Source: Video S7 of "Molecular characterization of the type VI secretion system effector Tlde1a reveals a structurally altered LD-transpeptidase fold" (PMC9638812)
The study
Tlde1a is a toxin that bacteria inject into neighbouring cells; it acts on peptidoglycan, the cell wall layer in the periplasm. The authors study its structure, change conserved residues one at a time, and test each variant for toxicity in E. coli and for activity on peptidoglycan.

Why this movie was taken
It is one of ten movies, covering the wild-type toxin, a catalytic mutant (C131A) and other point mutants. Here E. coli carry plasmid pBRA SP-Tlde1 R115A (arginine 115 changed to alanine), with a signal peptide that sends the protein to the periplasm. Cells lie on an LB-agarose pad with 0.2% L-arabinose, which induces expression, plus streptomycin, at 30 °C. Single panel, greyscale transmitted light (63× Ph3 phase objective), no fluorescent marker. One image every 15 min for 17 h; printed clock in hours:minutes, 00:00 to 17:00. Scale bar 5 µm. The strain is not named for the time-lapse.

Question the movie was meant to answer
How do cells making this variant grow, divide and keep their shape over time?

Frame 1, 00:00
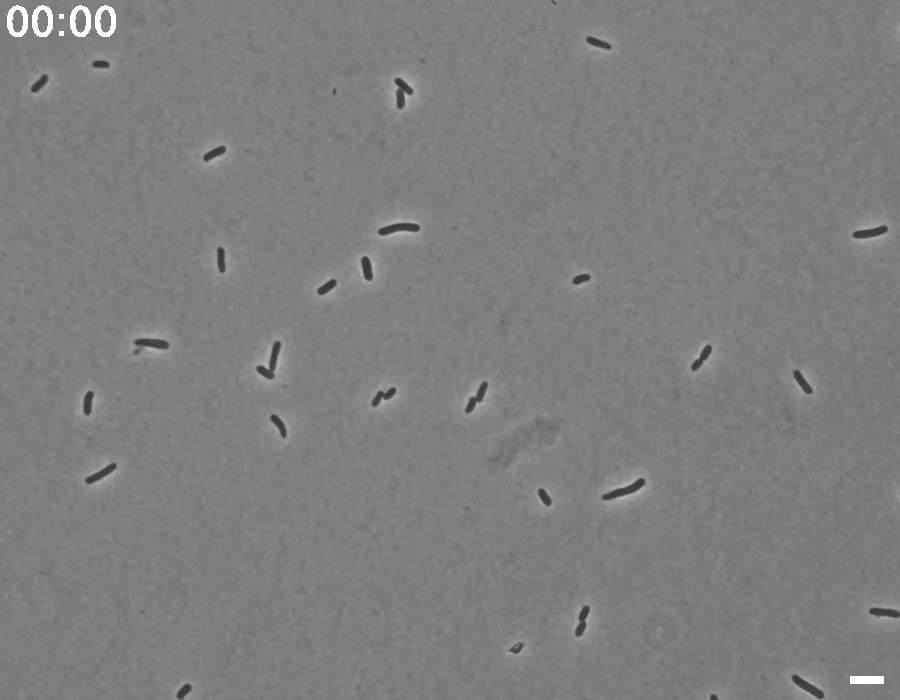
These are E. coli cells, each held in shape by peptidoglycan, a mesh of glycan strands cross-linked by short peptides in the periplasm. The mesh resists turgor, so a growing cell has to open it and insert new material, along the side wall to elongate and at mid-cell to build a septum. Earlier work on Tlde1a describes an L,D-transpeptidase-like enzyme whose catalytic cysteine attacks stem peptides, trimming tetrapeptides and swapping their terminal D-alanine. This probably starves the cell of substrates for cross-linking, and wild-type toxin was reported to disturb division and cause lysis. Here arabinose induces the R115A variant and the signal peptide exports it to the periplasm, so the cells attack their own wall if the variant still works. Streptomycin presumably retains the plasmid.

At 00:00 the cells still look intact: scattered, phase-dark, smooth rods of even width, mostly about 3–4 µm long and a few near 6 µm. Several pairs joined or touching end to end appear to be dividing or newly divided, so septation was working recently. No cell is clearly swollen, and little toxin has probably accumulated yet. If R115 is essential, the rods should form ordinary microcolonies; if not, swelling, failed division or lysis should follow.

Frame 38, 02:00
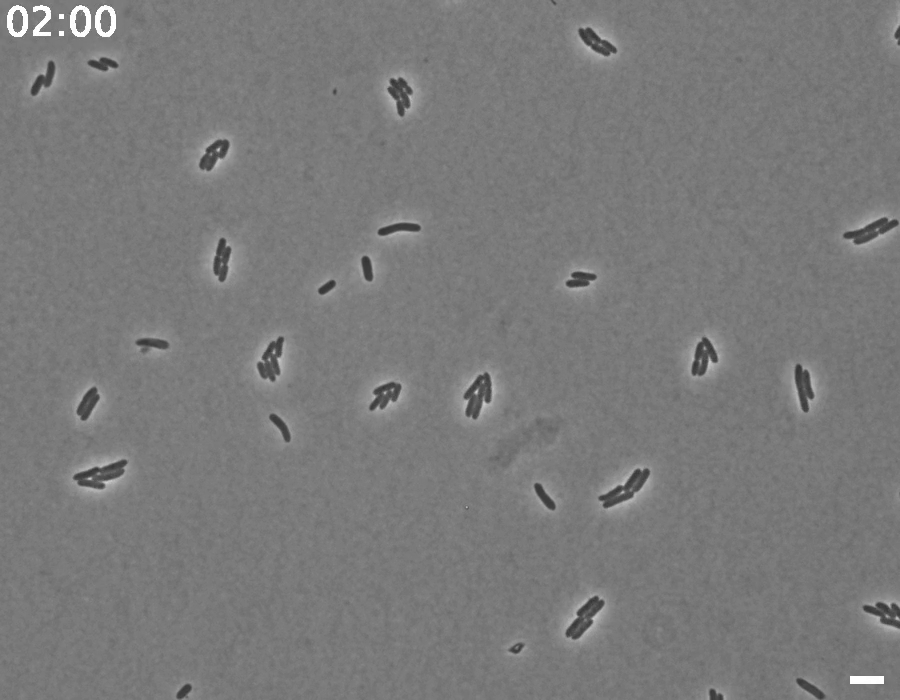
Most cells are elongating and dividing, so side-wall synthesis and septation still work two hours into arabinose exposure. Many single rods split at around 00:45, and several lineages divide again between 01:30 and 02:00, giving clusters of about four; this suggests roughly 45–75 min between divisions in the faster ones. Daughters separate, slide alongside one another and keep smooth sides and an even width, with no swelling or lysis visible. The peptidoglycan therefore still bears turgor and is cut cleanly at the septum. That fits a weakened R115A enzyme, but toxin may still be accumulating, so it does not yet prove inactivity.

Growth is uneven. One short rod lengthens from about 3 to 4.5 µm without dividing, while several others, including the curved 6 µm cell, barely change. These stalled cells remain phase-dark and were not growing from the outset, so they are probably dormant, damaged or streptomycin-inhibited rather than early toxin victims.

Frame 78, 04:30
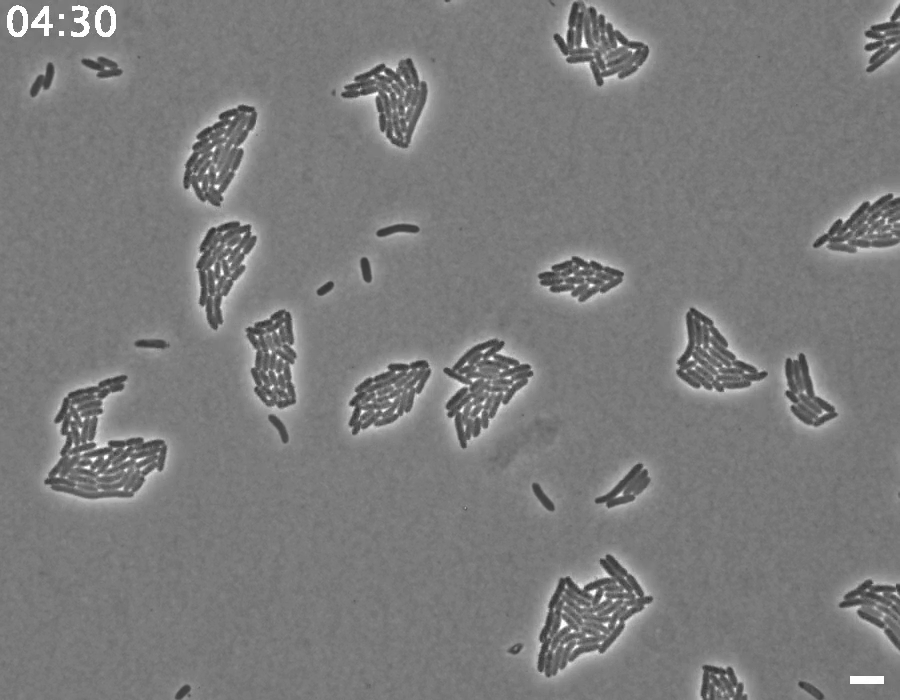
Most lineages are in sustained exponential growth, so both side-wall synthesis and septation keep working 4.5 h into arabinose exposure. Clusters of roughly four to six cells become flat microcolonies of about 20–35, some two to three doublings in 150 min, or about 45–75 min each. Daughters mostly stay near 3–4 µm and of even width, with no ballooning or bursting. The paler look of packed cells is probably partly phase-contrast shading. The rods align side by side, then buckle and fan out as growth pushes neighbours apart; two adjacent colonies have met. This further supports weak R115A toxicity, although expression was not measured here.

One lineage fails in a telling way. The long founder has made four cells by 02:00, then dividing stops: one daughter stretches from about 4 to 8–9 µm without a septum, so its side wall grows while division fails, and two sisters pale to the grey of cells deep in a colony, though only a few cells touch them. They may be losing contents. Elsewhere one pair stops after a single division, and the cluster beside it grows slowly, doubling its area in 150 min. Arrest is therefore not confined to cells inactive from the start. Most undivided founders remain dark, but one lone rod shrinks by about 15%. Uneven toxin expression, streptomycin or background damage could explain these failures.

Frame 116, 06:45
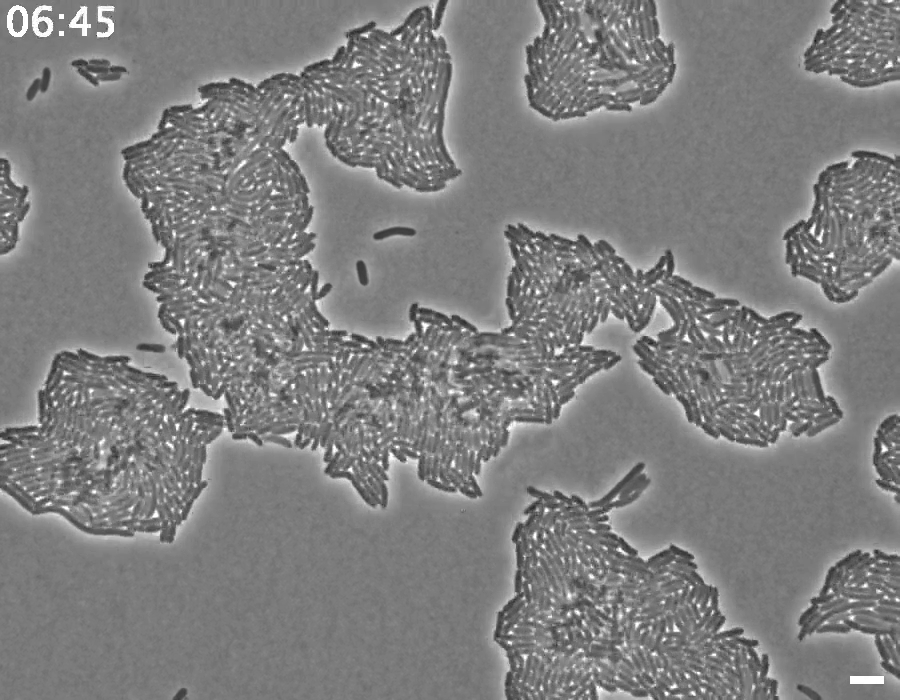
The dividing lineages are still growing nearly seven hours into arabinose exposure, but packing now limits where their daughters can go. Compact colonies enlarge about three- to fourfold in area over 135 min, fewer than two doublings, and the footprint slows from about 1.75-fold per hour before 06:00 to about 1.5-fold afterwards. From about 05:30–06:00, dark patches appear inside the colonies and spread by 06:45, while the margins stay single-layered. Interior cells are probably being squeezed upward into a second layer as pressure builds, so slower spreading need not mean slower division.

Neighbours collide and fuse into a continuous sheet of mostly narrow, short rods without ballooning. Side-wall insertion and septation therefore keep up in most cells, further supporting weak R115A toxicity. Two colony margins, however, now carry smooth, unbroken profiles of about 15 µm, clear by 06:15–06:45. These are probably filaments that elongate without septating, though tightly joined rods could look alike.

The arrested lineage still carries its own undivided cell, now about 9 µm and no longer lengthening, beside its pale sisters. Most stalled rods remain dark among expanding neighbours, which argues against general exhaustion of the pad; one curved rod looks paler as a colony engulfs it. The small cluster near the isolated pair gains a few cells, so it is slow rather than fully arrested.

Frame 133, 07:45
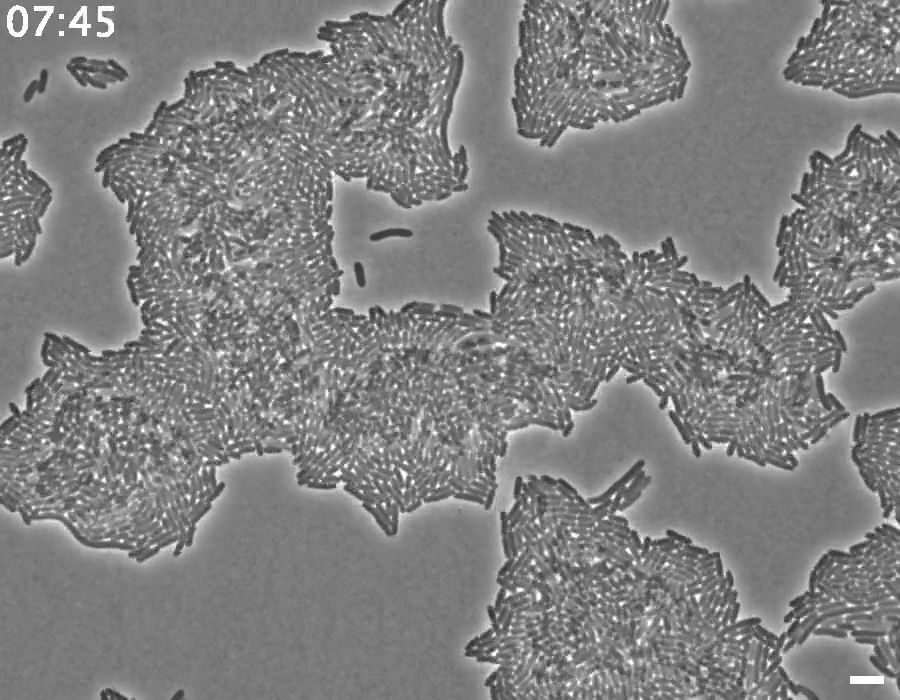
The dividing lineages keep adding cells, but more of that growth now goes upward. Colonies widen their footprint only about 1.3-fold in this hour, continuing the slowing from about 1.75-fold per hour before 06:00, while the dark, mottled texture spreads through most colony interiors. Aligned rods are giving way to overlapping layers, so slower spreading need not mean slower division. Neighbouring colonies fuse, closing the gaps between them by about 07:30, and another touches the sheet by 07:45. Most margin cells are still short, narrow rods without ballooning, so the R115A variant remains apparently well tolerated at the septum and side wall. The long, smooth profiles on two margins persist at about 15–18 µm, unbroken, so the rare division failures are not being repaired.

The pair of isolated dark rods inside the bay does not change, while two other stalled rods are overtaken by advancing colony edges. The slow cluster adds a few more cells. The arrested lineage keeps its undivided, dark cell of about 9 µm while a colony grows in beneath it. A few rods at colony edges, where overlap is less likely, look paler than neighbours and barely grow; these may be damaged or emptied cells, but they are rare.

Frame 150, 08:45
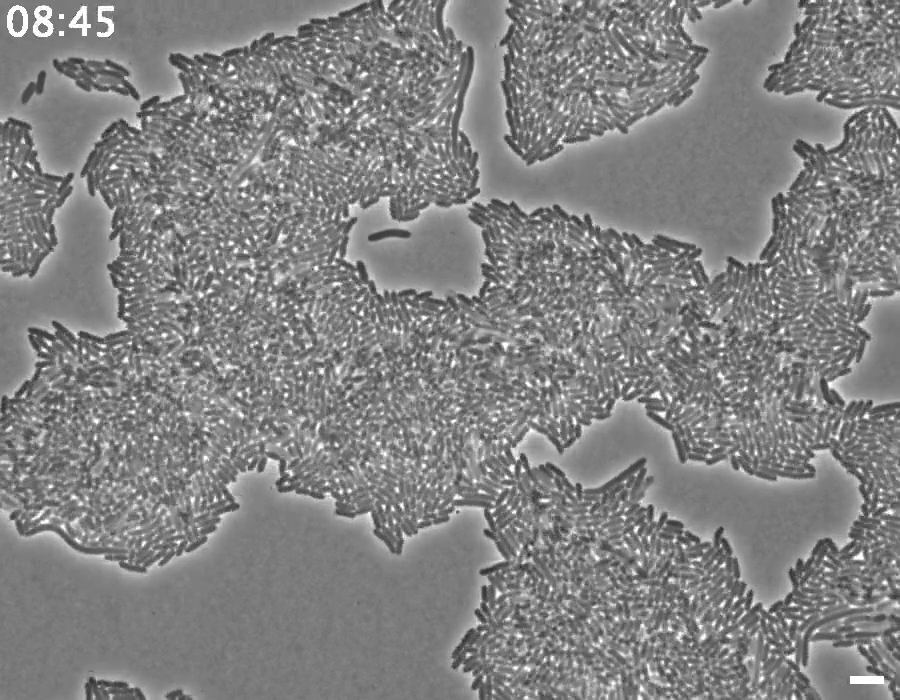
The sheet is still growing, but its free edges now advance only about 2–3 µm in the hour, widening the footprint perhaps 1.1- to 1.2-fold. The mottled texture now covers nearly all the interior, so upward growth probably absorbs many new cells; local nutrient depletion may also be slowing them, and one focal plane cannot separate the two. Edges join at the right by about 08:15 and below by about 08:30, and the central bay is nearly sealed.

Most margin cells remain short, even rods, with no ballooning or obvious lysis. The smooth, curved profiles of roughly 15 µm persist along colony edges, and a curved one now stands out in the lower-right colony. They are probably cells that elongated without septating, though unresolved end-to-end rods are possible. They bend under pressure from the cells behind and barely lengthen, which shows an occasional division failure, not general toxicity.

The advancing edge engulfs the short stalled rod; the curved rod and isolated pair stay unchanged. The slow cluster lengthens clearly and its tip almost reaches the sheet, so it was delayed, not arrested.

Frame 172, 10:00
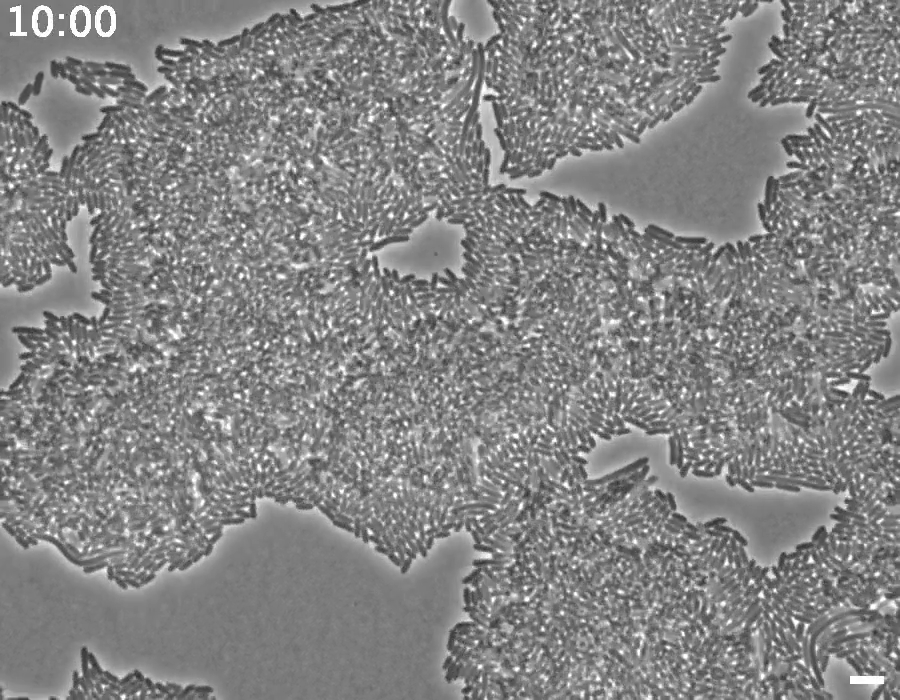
The dividing lineages keep growing ten hours into arabinose exposure, but slow spreading persists: most free edges advance only about 2–5 µm in 75 min. Interior texture becomes finer and more mottled as rods overlap, so upward growth probably still takes up many new cells, with nutrient depletion a possible added brake. Expansion closes a small pocket by about 09:30, joins the left colony to the sheet at about the same time, and shrinks the central bay by more than half.

Margin cells still look like short, even rods without ballooning, so septation and wall integrity appear to hold, consistent with weak R115A toxicity. The long profiles persist and some bend further or are pressed into colony seams, without visible bursting; they remain a minority. Small pale patches inside the sheet could be gaps, overlap or emptied cells.

The sheet reaches the curved stalled rod by 09:15–09:30 and partly surrounds it, yet the rod stays dark and similar in length. The isolated pair is also unchanged. The slow cluster meets the sheet at about 09:00 and by 10:00 is joined to it along a broad front, so its descendants now grow as part of the population.

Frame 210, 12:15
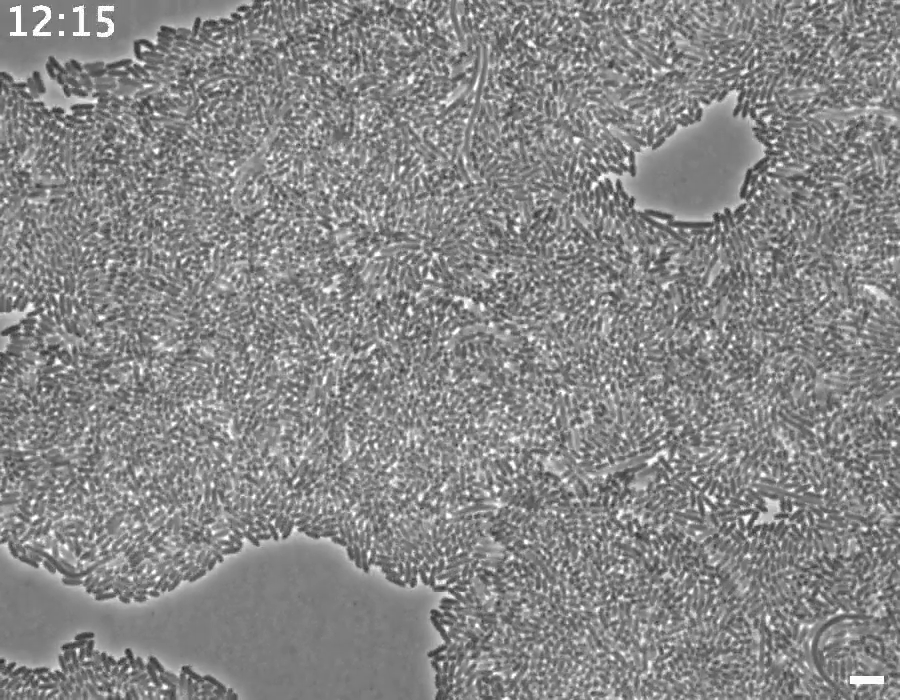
The population is still growing twelve hours into arabinose exposure, but it mostly fills remaining space. Between 10:00 and 12:15 opposing fronts close the narrow upper seam by about 10:45 and the pocket around the curved rod by about 11:45; the lower bay shrinks to a sliver and the upper-right gap to about a third of its size. Open edges advance only about 2–6 µm in all, slower than before, probably from nutrient depletion as well as upward growth.

Interior texture becomes finer and more even, with rod outlines often looking shorter. Cells may be dividing at smaller size as growth slows, as E. coli does near stationary phase, though tilted or overlapping rods would look similar. Margin cells remain even rods without ballooning, still favouring weak R115A toxicity.

Long profiles persist in seams and, at the lower left, now lie just behind a row of shorter rods that has grown out past them. The undivided cell of the arrested lineage, unchanged at about 9 µm since 05:30, pales once surrounded, around 11:30: perhaps lost contents, perhaps shading by neighbours. The slow cluster is widely fused with the sheet, which now also reaches the isolated pair and pushes its two rods side by side.

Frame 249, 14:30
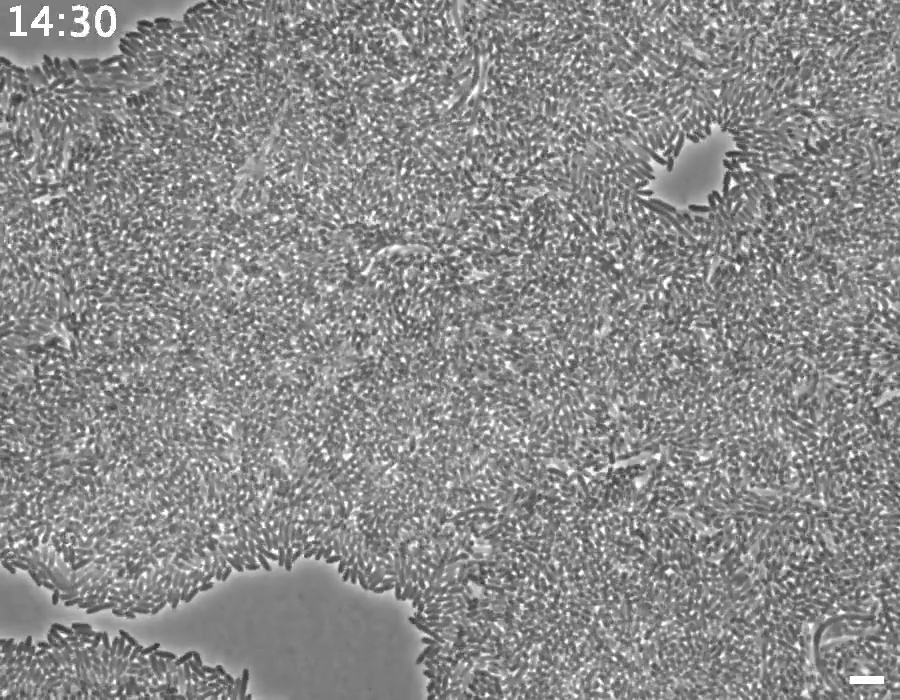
The population is still growing more than fourteen hours into arabinose exposure, so side-wall synthesis and septation have not collapsed. Most open edges advance only about 2–4 µm in 135 min, somewhat less than in the previous interval. This is probably residual growth limited by nutrients and shared with upward piling. Expansion seals the lower sliver and the left-edge pocket by about 13:00–13:15 and the upper-left notch by about 14:00; the upper-right gap falls to roughly 40% of its area, and the channel between the lower-left fronts narrows by half or more.

Margin rods stay even in width, without ballooning, and many now point outward into the bay, probably turned by pressure from behind. The interior is more finely speckled, consistent with smaller or tilted cells.

The long profile at the lower left is still dark and unbroken at 13:15, behind the margin rods, but pales along with a few neighbours by 14:00 without visibly dividing. It may have lost its contents, though burial under other cells and a shift in focus at about this time could also dull it. From about 13:15–14:00 a pale oval roughly 3 µm long and wider than nearby rods also stands out just behind the bay edge; it could be an emptied, swollen cell or a gap. Other long profiles persist, including the large curl. Such candidates remain rare, still favouring weak R115A toxicity.

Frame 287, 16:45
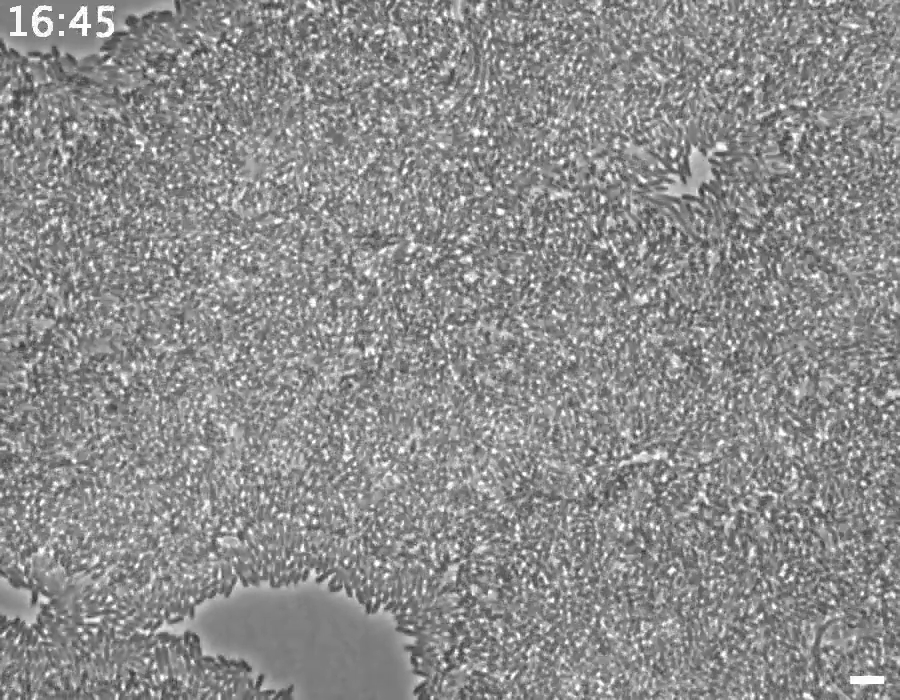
The population is still growing almost seventeen hours into arabinose exposure, slowly but enough to keep closing space. The lower-left fronts make contact and merge by 16:45, leaving a small pocket at the edge, and the upper-right gap shrinks to roughly a quarter or less of its area. Elsewhere, edges advance about 2–6 µm in 135 min, with no abrupt collapse.

The focal plane shifts between time points: when it rises, interior rods stay sharp while the margin blurs, so the sheet is thicker inside than at its rim. This strengthens the upward-piling explanation, though nutrient limitation probably also contributes.

Sharply focused margin rods remain short and even, many pointing into the bay, without ballooning. The large curl fades, probably buried beneath newer layers. The pale oval behind the bay edge persists, perhaps slightly wider. At the lower left, the pale bundle left where the long profile lay blurs into one broad pale patch about 5 µm across by 16:45; emptied cells collapsing together would look like this, but so would out-of-focus overlap. Such candidates remain rare, so R115A still looks only weakly toxic, if at all, assuming it is expressed.

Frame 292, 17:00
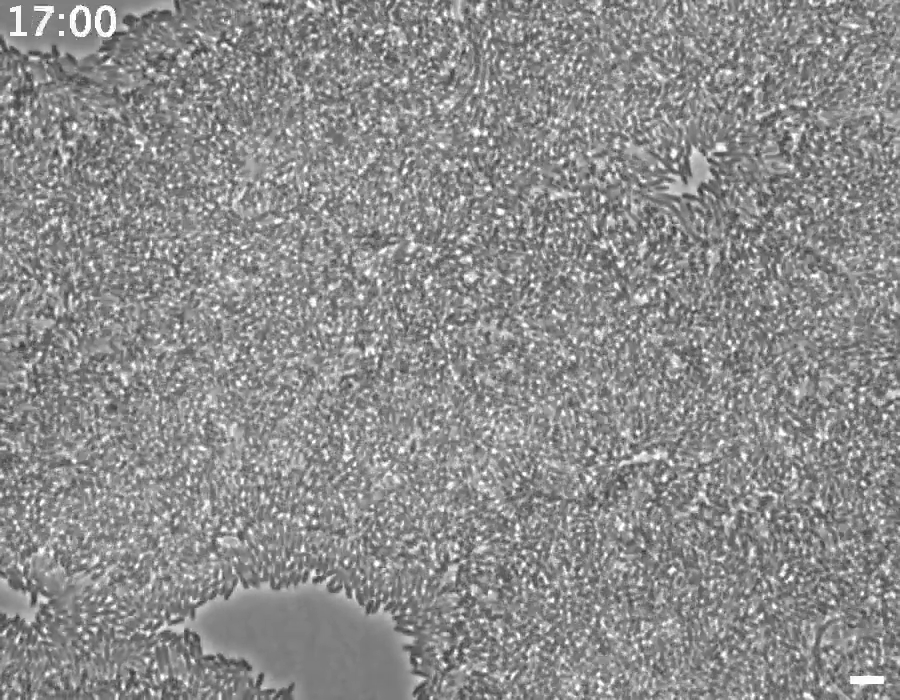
The population shows almost no visible change in this last 15 min: the bay edges and upper-right gap keep nearly the same outlines, and individual margin rods can be matched between the two time points. At the recent rate, an edge would move only about 0.2–0.7 µm in this time, so this fits slow residual growth and cannot show whether the cells have stopped. No new ballooning or bursting appears, and the pale oval behind the bay edge is unchanged, so if it is an emptied cell it is not spreading damage.

After 17 h on arabinose, most lineages have built a crowded, layered sheet whose margin rods are still short and even. Their peptidoglycan evidently supported elongation, septation and turgor throughout. R115A therefore probably has little toxicity, but this movie cannot separate lost enzyme activity from poor expression, folding or export; protein blots and peptidoglycan assays would be needed.

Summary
*E. coli* keeps its rod shape by adding peptidoglycan to the side wall as it elongates and at the septum as it divides; a periplasmic wall toxin should disrupt one or both. Here arabinose should induce exported Tlde1a R115A. Most lineages nevertheless divide by 00:45–02:00 and grow exponentially until about 06:00, roughly one doubling per 45–75 min. Colonies collide and fuse, and dark interior patches from about 05:30–06:00 suggest cells are squeezed into a second layer. The footprint then widens more slowly, about 1.3-fold per hour by 07:45, probably through upward growth and later nutrient depletion. From 10:00 to 17:00 the sheet mainly fills gaps: the central bay closes, the lower-left fronts merge by 16:45, and the upper-right gap shrinks to a remnant. Margin rods stay narrow and even, without clear ballooning or bursting. About 8 of 26 founders never divide, one stops as a pair, one stops at four cells with a filament and pale sisters, one cluster is delayed, and a few long profiles appear.

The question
Cells carrying the R115A construct mostly elongate, divide and keep a normal rod shape throughout induction. The movie answers this clearly up to about 06:45, when most rods can be seen, and partly afterwards, because layering hides interior cells. The study's companion movies make the comparison sharp. Wild-type cells also divide by 02:00, but by 04:30 they are long and curved, and spreading has almost stopped; lemon-shaped swelling is widespread by 08:45, and most cells are emptied by 17:00. Cells with the catalytic C131A variant instead fill the field with short rods, as R115A cells do. R115A therefore looks like the inactive mutant, and R115 is probably needed for toxicity. Lost activity still cannot be separated from poor expression, folding or export without protein blots and peptidoglycan assays.

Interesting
1. Founders differ greatly: about a third never divide, and the curved rod stays dark and unchanged for hours beside growing neighbours. The C131A movie also shows many non-growing founders, so toxin activity is an unlikely cause; dormancy, handling damage or streptomycin could explain it. Tests: omit arabinose or streptomycin, use empty vector, and add a viability dye.

2. Smooth profiles of about 15 µm line colony edges from 06:15–06:45, and one isolated daughter stretches from about 4 to 9 µm between 02:00 and 05:30 without dividing. That daughter is a clear division failure; the margin profiles could still be chains. Similar profiles of 11–18 µm line a C131A colony, which favours background stress over residual toxin activity. Membrane, FtsZ and DNA labels, counted across many fields, would test this.

3. Edge rods often lie along the margin at 08:45, but many point into the bay at 14:30, while interior outlines look shorter. Pressure may reorient cells as nutrient limitation shortens them. The reorientation is fairly clear; shortening is uncertain because tilt looks similar. Confocal stacks with labelled membranes and refreshed medium would test both.

